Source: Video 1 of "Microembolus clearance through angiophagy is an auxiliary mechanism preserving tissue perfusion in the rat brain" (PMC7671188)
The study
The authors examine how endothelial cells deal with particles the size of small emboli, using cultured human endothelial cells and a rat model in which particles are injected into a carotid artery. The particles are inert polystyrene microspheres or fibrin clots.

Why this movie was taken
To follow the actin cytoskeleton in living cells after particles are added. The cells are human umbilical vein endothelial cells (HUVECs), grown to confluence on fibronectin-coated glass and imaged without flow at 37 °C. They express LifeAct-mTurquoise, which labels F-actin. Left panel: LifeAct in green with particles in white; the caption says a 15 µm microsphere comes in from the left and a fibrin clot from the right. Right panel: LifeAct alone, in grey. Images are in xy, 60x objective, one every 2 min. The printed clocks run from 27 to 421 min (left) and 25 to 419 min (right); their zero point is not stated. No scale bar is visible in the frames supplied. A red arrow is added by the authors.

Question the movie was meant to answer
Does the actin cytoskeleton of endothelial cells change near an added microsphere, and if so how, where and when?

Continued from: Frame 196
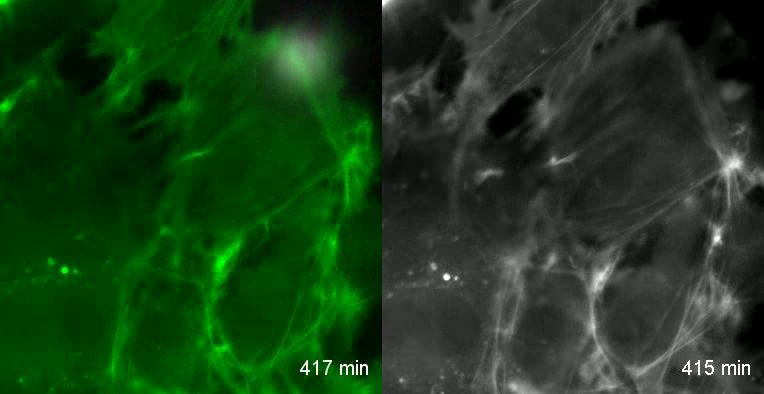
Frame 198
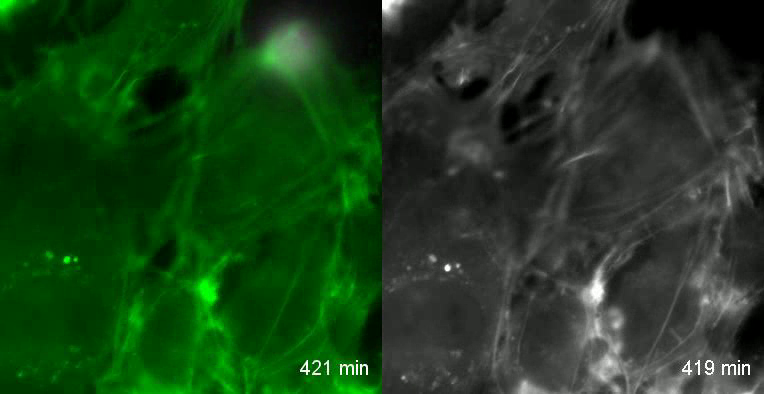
The dim lower-side cell relaxes its anchored edge while the microsphere remains at its far tip. The star dissolves into short, loose fibres between 417 and 419 min, and the cable toward the sphere blurs, probably because actomyosin tension or an adhesion is lost. The sphere slips only slightly outward by 419, then nearly stops. A compact LifeAct patch lies at its cell-side edge at 421, but no ring encircles it; this could be a local contact or simply the cell's tensioned corner.

Contraction shifts to the lower cells: the curved border cable breaks up as its actin condenses into a bright node, with bleb-like bulges beneath it at 419 that are less distinct by 421. Among the upper cells, a rounded, ruffle-like sheet fills one gap while the neighbouring gap merges and rounds out, and a small hole opens near the node. Remodelling therefore remains widespread to the end. Across the movie a rimmed spot has returned under the sphere several times and moved with it; completed engulfment is not shown in this plane.

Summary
Confluent endothelial cells continually trade protrusion for contraction: spreading sheets and spikes close gaps, then cables and star-shaped foci pull borders taut and sometimes reopen them. The strongly labelled cell bridged to a neighbour by 71 min, released that bridge by about 103, re-anchored at about 219-231 and detached by 249. The lower cells opened holes beneath the microsphere at 109-113 and a larger gap at 125-135, refilled it by 139, and then alternated between taut networks and ragged, spreading edges.

The clot and small particle drifted mainly with the pale, weakly labelled cell. From about 47 min the clot had a LifeAct-poor footprint that copied its lobes and turned with it; the small particle had one from about 67. The microsphere moved in bursts beside remodelling borders. A rimmed, LifeAct-poor spot lay under its centre at 221-227, 251-267, 293-307, 315-333 and 349-351. A brighter, irregular pocket surrounded it at 383-395; the sphere left quickly after 407 as a star formed behind it. Carriage on contractile cells is the likeliest reading; rolling remains possible.

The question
Yes for a local change, no for proven enclosure. Beneath the microsphere, the cells repeatedly show a dark spot with a thin actin rim, about half as wide as the sphere's blurred image. It is centred on the sphere, reappears there after long moves (285-293 min) and follows it during fast ones (313-321). The authors' arrow marks the site at 223-241, 245-269 and 293-361, including times when no rim is distinct. A faint small ring under the sphere at 79-89 min may be an earlier case. A moving dent or actin cup fits best; in other work, brain endothelial cells form actin crowns around infected red cells they engulf (PMC2912387). The clot instead displaces LifeAct within the pale cell without a bright rim. In the study's companion clot movie the authors read such an imprint as uptake, so uptake is plausible here too. Bundles, ruffles, gaps and stars also arise far from particles, so these are not shown to be responses. One focal plane leaves enclosure open, and no particle-free control tests whether the sphere triggers the wider remodelling.

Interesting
First, the clot's footprint matches its changing shape for over three hours. The clot may press into the pale cell or sit inside it without lasting actin; light blocking is a weaker alternative. Confidence is high that the footprint belongs to the clot, moderate for displacement of the cell's actin, low for uptake. Confocal z-stacks with a membrane dye and an outside-only clot label would test this.

Second, the microsphere's rim fades and returns while nearby fibres stay sharp, and recentres within minutes of a jump. Either actin rebuilds fast at each new contact, or the sphere carries a dent or cup whose height changes. Confidence is high for the association, low for which mechanism. Fast z-stacks with an Arp2/3 inhibitor, or photobleaching of the rim, could separate these.

Third, the sphere's jumps often coincide with gaps or tension changes (133-137, 285-293, 407-417 min), and cables converge on star-shaped foci that form and dissolve within tens of minutes. Junction rupture and contraction may move attached particles. Confidence is moderate for the association, low for cause. Traction-force imaging, blebbistatin, paxillin and VE-cadherin reporters and tracking of many spheres would help.

